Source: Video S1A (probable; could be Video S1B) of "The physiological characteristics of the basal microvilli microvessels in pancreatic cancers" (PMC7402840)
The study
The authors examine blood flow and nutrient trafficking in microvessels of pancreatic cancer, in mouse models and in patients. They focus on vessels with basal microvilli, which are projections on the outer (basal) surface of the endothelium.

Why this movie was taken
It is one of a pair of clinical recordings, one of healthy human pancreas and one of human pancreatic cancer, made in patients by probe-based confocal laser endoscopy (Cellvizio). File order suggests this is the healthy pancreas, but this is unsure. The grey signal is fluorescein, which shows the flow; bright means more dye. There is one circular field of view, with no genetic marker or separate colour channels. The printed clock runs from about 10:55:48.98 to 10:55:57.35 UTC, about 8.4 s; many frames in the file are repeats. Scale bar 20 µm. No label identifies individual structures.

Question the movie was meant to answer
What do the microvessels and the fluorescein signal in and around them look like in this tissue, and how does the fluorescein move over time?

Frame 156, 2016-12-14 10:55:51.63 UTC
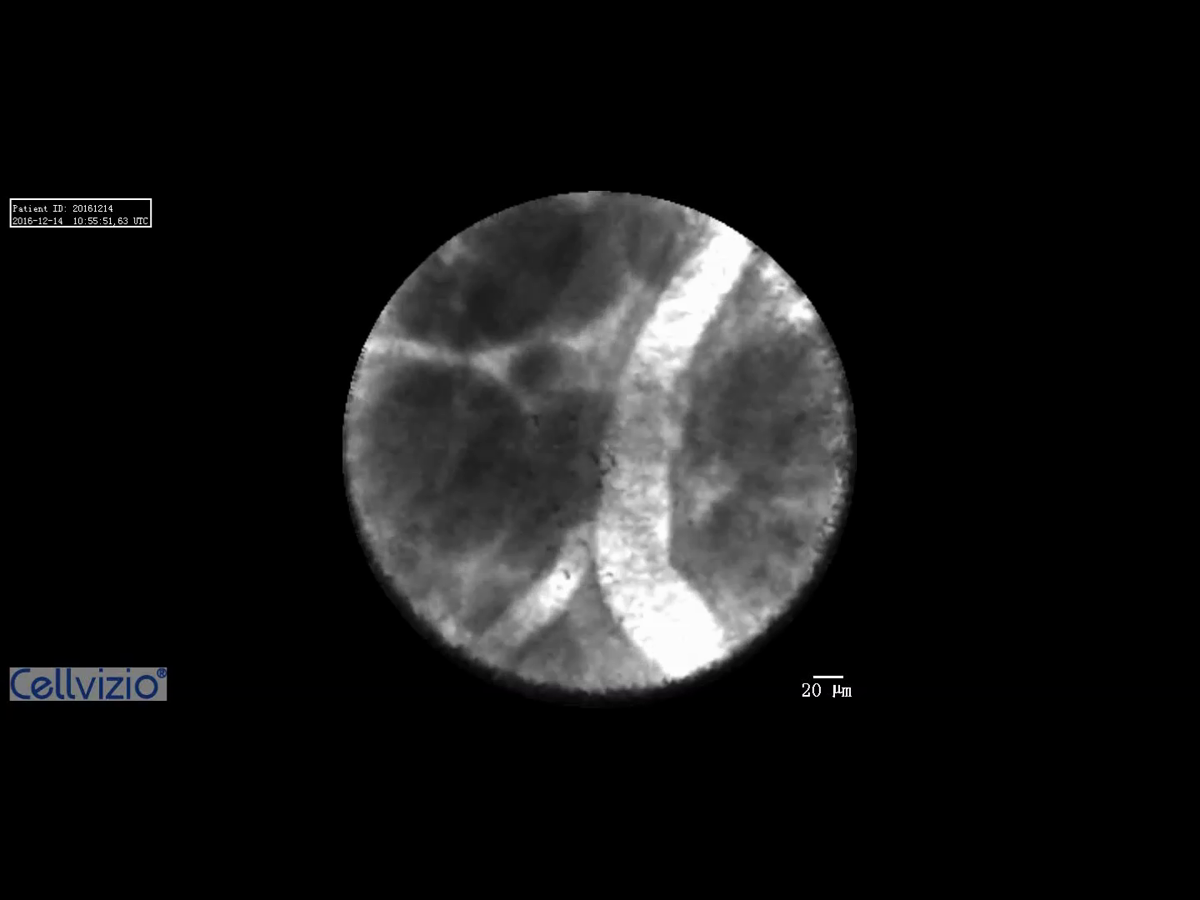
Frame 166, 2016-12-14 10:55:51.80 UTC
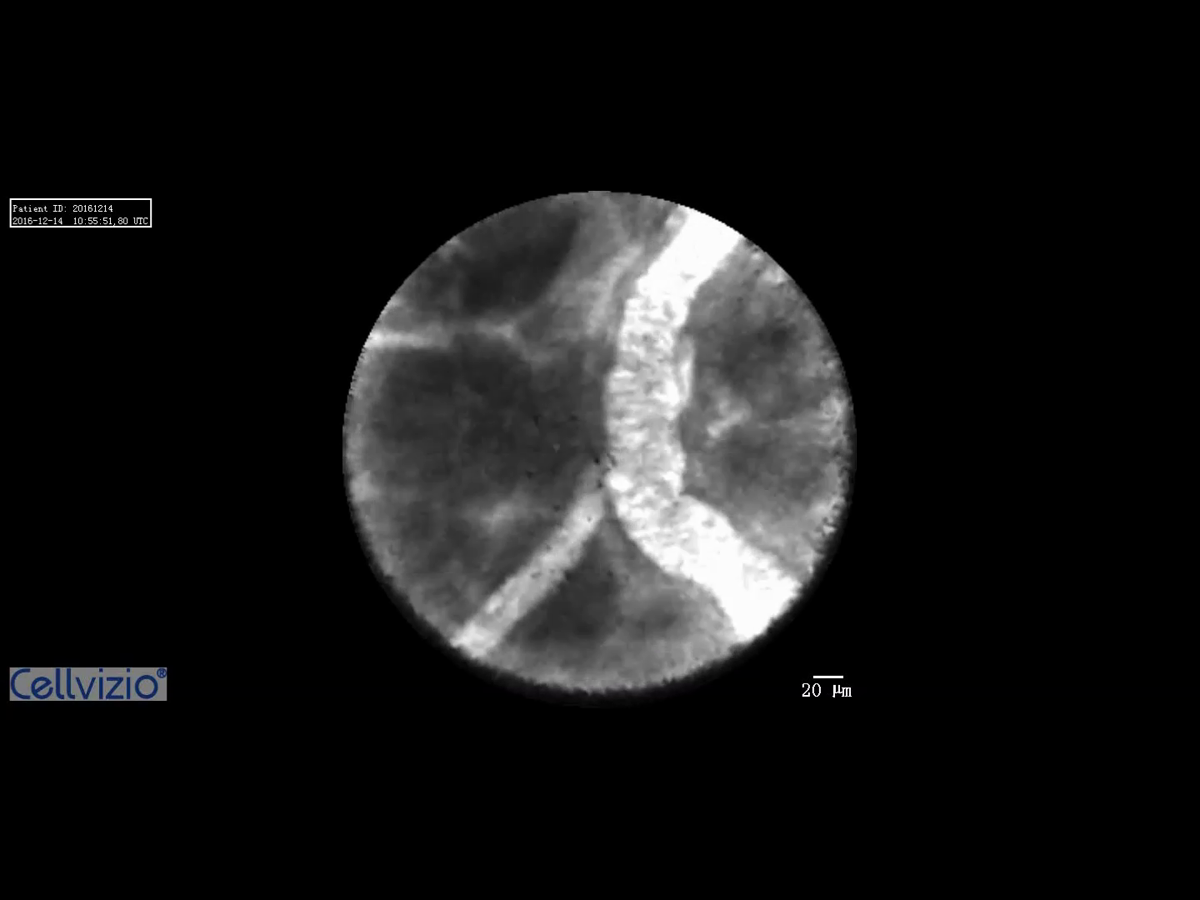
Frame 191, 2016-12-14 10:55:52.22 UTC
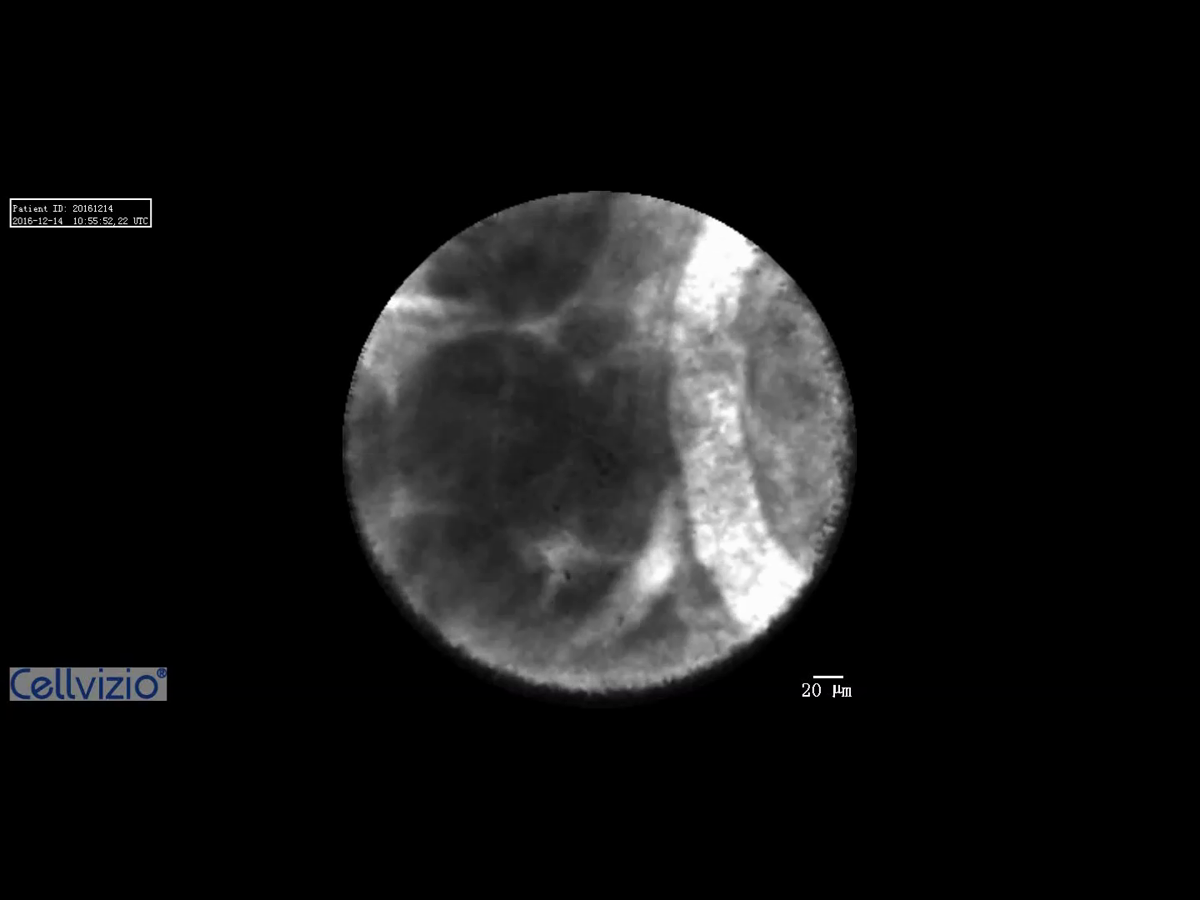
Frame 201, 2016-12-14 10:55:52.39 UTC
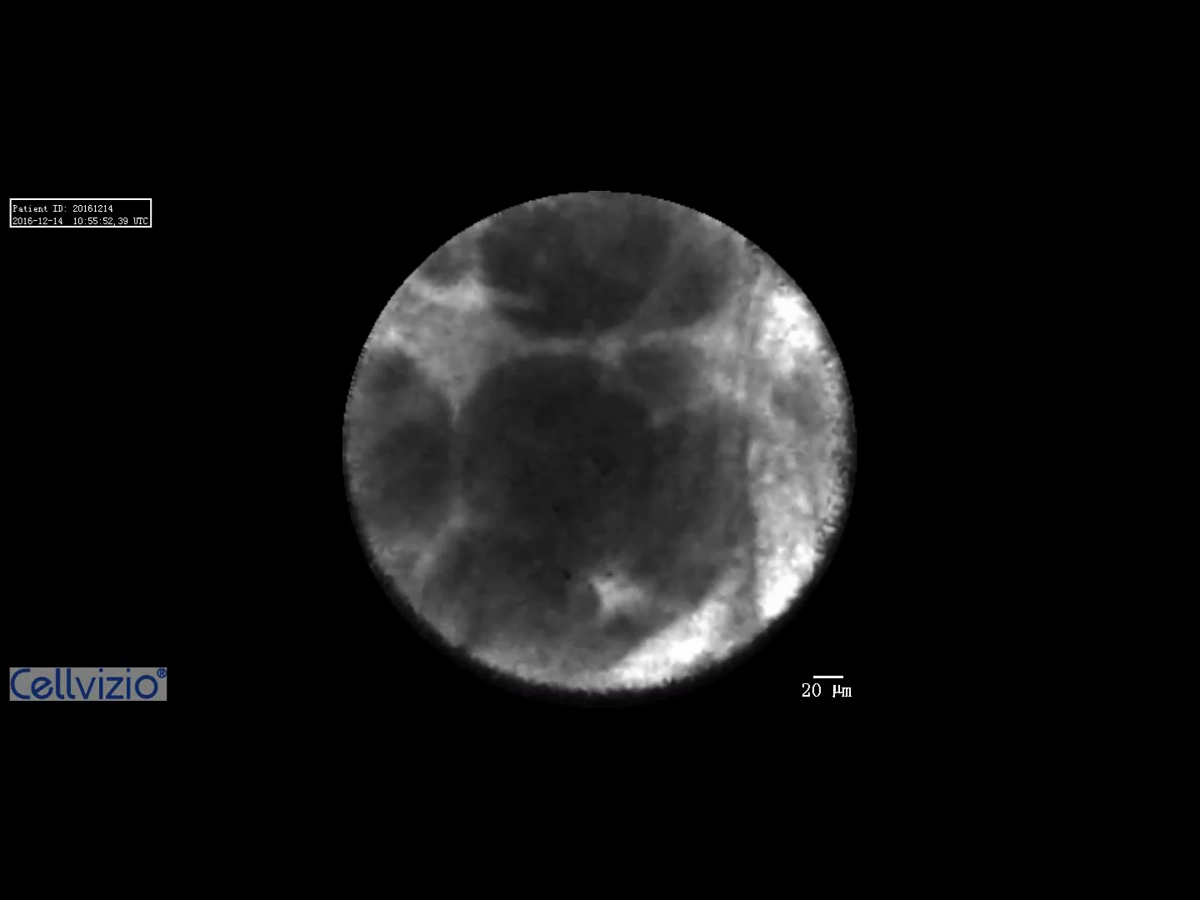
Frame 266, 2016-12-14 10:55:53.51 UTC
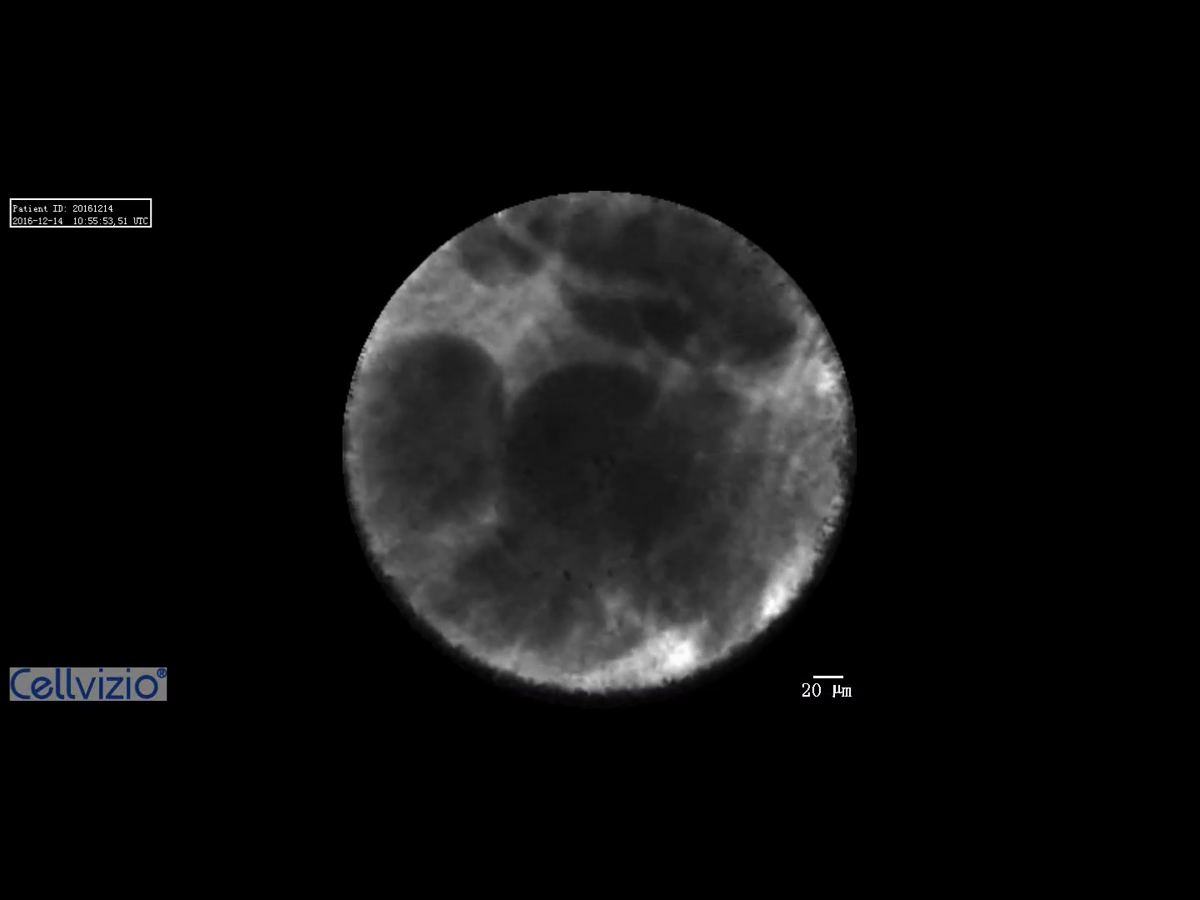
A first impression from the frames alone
Grain in the lumen is distorted differently from the tissue beside it, so scan skew might reveal flow direction. Seen: at 51.80 s the trunk lumen is crossed by short streaks lying across the vessel, while neighbouring lobules and septa are not flattened the same way. At 56.16 s the side vessel, which runs obliquely, shows lengthwise streaks instead. Seen: tissue flattens or stretches along one fixed axis at 56.41-57.27 s, depending on its direction of sweep. Established: in line scanning, objects moving against the slow scan are compressed and those moving with it are stretched. Inference: the trunk streaks could be red cells compressed because they move against the slow scan. Tissue sweeps in the same movie would supply the calibration. This might recover flow direction and a rough speed even though no cell can be tracked. The main rival is circumferential smooth muscle or wall texture, because the notes found that part of the pattern travels with the wall.

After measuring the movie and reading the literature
Vessel streaks cannot yet show blood flow direction
Fine streaks in one bright vessel of the healthy human pancreas lie along the image rows, but nearby tissue has much of the same grain, part of the pattern reappears beside the same stretch of wall, and no moving pattern was found, so they cannot be read as blood cells distorted by flow.

Two tests this claim needs cannot be run: the same vessel at a second probe rotation, and unclipped raw data. Two that could be run do not support it: the oblique segment lacks the tilt expected from flow, and no moving grain was found.

The recording crosses a wide dye-filled vessel and a thin side vessel in human pancreas; Figure 5D labels it healthy. The first reader proposed that streaks in the wide vessel are red cells squashed by moving against the scan.

The principle is published: scanning against flow shortens a cell, scanning with it lengthens one (PMC6610068). Tissue motion here supplies a calibration: downward acceleration goes with vertical stretch (15 pairs, r=0.80), so the scan probably runs downward and flattening would mean upward flow.

In the wide vessel the grain is longer along image rows than isotropic phantoms predict, in 8 of 9 middle-segment frames and 7 of 8 lower-segment frames. The lower, oblique segment averages 176 degrees, not perpendicular to the vessel, which argues against circumferential muscle, though two frames deviate. The side-vessel streaks vanish in 4 of 4 frames once the bright-centred tube profile is removed; this test is only moderately sensitive.

Is the wide vessel different from tissue? The answer is mixed. It exceeds tissue in 7 of 8 paired frames (p 0.04), but in 4 of 8 after the average fixed pattern is removed (p 0.38). In the four frames from 166 to 181, where the streaks were reported, it exceeds tissue in 4 of 4 both ways. The first reader's contrast therefore has some basis in those frames.

Does the grain move with blood? Near the wall-predicted position it correlates at 0.20-0.44, ranking first of 23 positions in 6 of 7 pairs, and 5 of 7 after pattern removal. The exception, 161-166, peaks about 184 pixels upward, barely above its wall value. An injected rigid flow carrying 35% of the variance would have stood out in 7 of 7 pairs; flow that shears within 85 ms would not. Against a wall explanation, the persistent part is clearly row-elongated in only 3 of 7 pairs. In the last 4 of 7 pairs grain sits 4-12 pixels upward of the tissue prediction; fibre-pattern removal does not abolish this, and it stays unresolved between registration error, video carry-over and slow creep.

What is seen is row alignment, partial persistence and no detected flow lag. The cause is untested. I favour mixed texture (about 60%) and leave flow-flattened cells about 20%, with about 18% for the stronger claim that direction could be read. This concerns one vessel in one patient; the other movie has no comparable vessel in the sampled frames. Flow direction and speed are not established here.

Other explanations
1. Red cells flattened by upward flow against a downward scan (about 20%). For: row-aligned grain; scan calibration (15 pairs); phantom at 0.4 of scan speed gives Q 0.11, near the measured value; trunk excess over tissue in 4 of 4 frames 166-181; one pair, 161-166, has its top peak at about -184 px, upward, but only 0.22 against 0.20 near the wall. Against: 6 of 7 pairs peak near the wall. A rigid pattern injected at -180 px reached 0.31-0.41 at 35% of variance, above every competing off-wall peak in 7 of 7 pairs, and nothing like that is seen; flow that shears or decorrelates in 85 ms would be missed. Upward flow should tilt oblique grain to about 160 deg; the mean is 176 (U 0.02, sem 0.03, against 0.09), though clipped and with frame 176 at 158 deg.

2. Circumferential muscle or wall bands (about 5%). For: near-wall persistence; frame 171 lower segment at 130 deg. Against: mean lower-segment axis 176 deg, not the 122 deg of the phantom.

3. General row blur (about 10%). For: row-aligned mean axes, shared by same-frame tissue. Against: no net row bias in the cancer movie or side vessel.

4. Slow upward creep of lumen content (about 5%). For: grain sits 4-12 px upward of the tissue prediction in the last 4 of 7 pairs, also after fixed-pattern removal. Against: 166-171 is +4; the 171-176 fixed-window peak lies at the tissue shift; in 181-186 it equals zero image shift. Unresolved.

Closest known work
PMC6610068 (opened) is nearest: apparent red-cell size grows when scanning with flow and shrinks against it, D_app = D_real*V_scan/(V_scan - V_RBC), used to recover size and speed. Same: the principle proposed here. Differs: two-photon line scans of mouse brain vessels. Left as new: only its use on clinical 2-D fibre-bundle frames, and that is not demonstrated here.
PMC5575283 (opened): clinical probe endomicroscopy of tumour vessels at 12 frames/s, flow defects scored from moving pictures; no scan-distortion analysis in passages read.
PMC6815344 (opened): Cellvizio with mirror raster over a fibre bundle in eyes; diameter and signal only in passages read.
PMC9022085 (abstract only): line-scan velocity algorithms.
Memory lead, unverified: a conference paper by Savoire and colleagues on blood-cell velocity from a single fibred-confocal image; not found by search.

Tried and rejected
Raw autocorrelation and structure-tensor axes: biased along narrow vessels, replaced by profile removal with phantoms.
Flow-lagged grain to +/-320 px: pooled peak at zero lag; one pair, 161-166, peaks near -184 px.
My first explanation of the upward slip as fibre-fixed texture was withdrawn as general: average-pattern removal leaves the slip. Zero-shift texture is the best match in 9 of 9 pairs only in one dark lobule window, in 2 of 9 in the lower tissue window, 0 of 9 in the right tissue window and 1 of 9 in the trunk.
Registration failed for frames 431-471, so those sweeps, including the one at 56.7 s that the first reader named, did not enter the calibration.
Not runnable here: a second probe rotation; unclipped raw data.

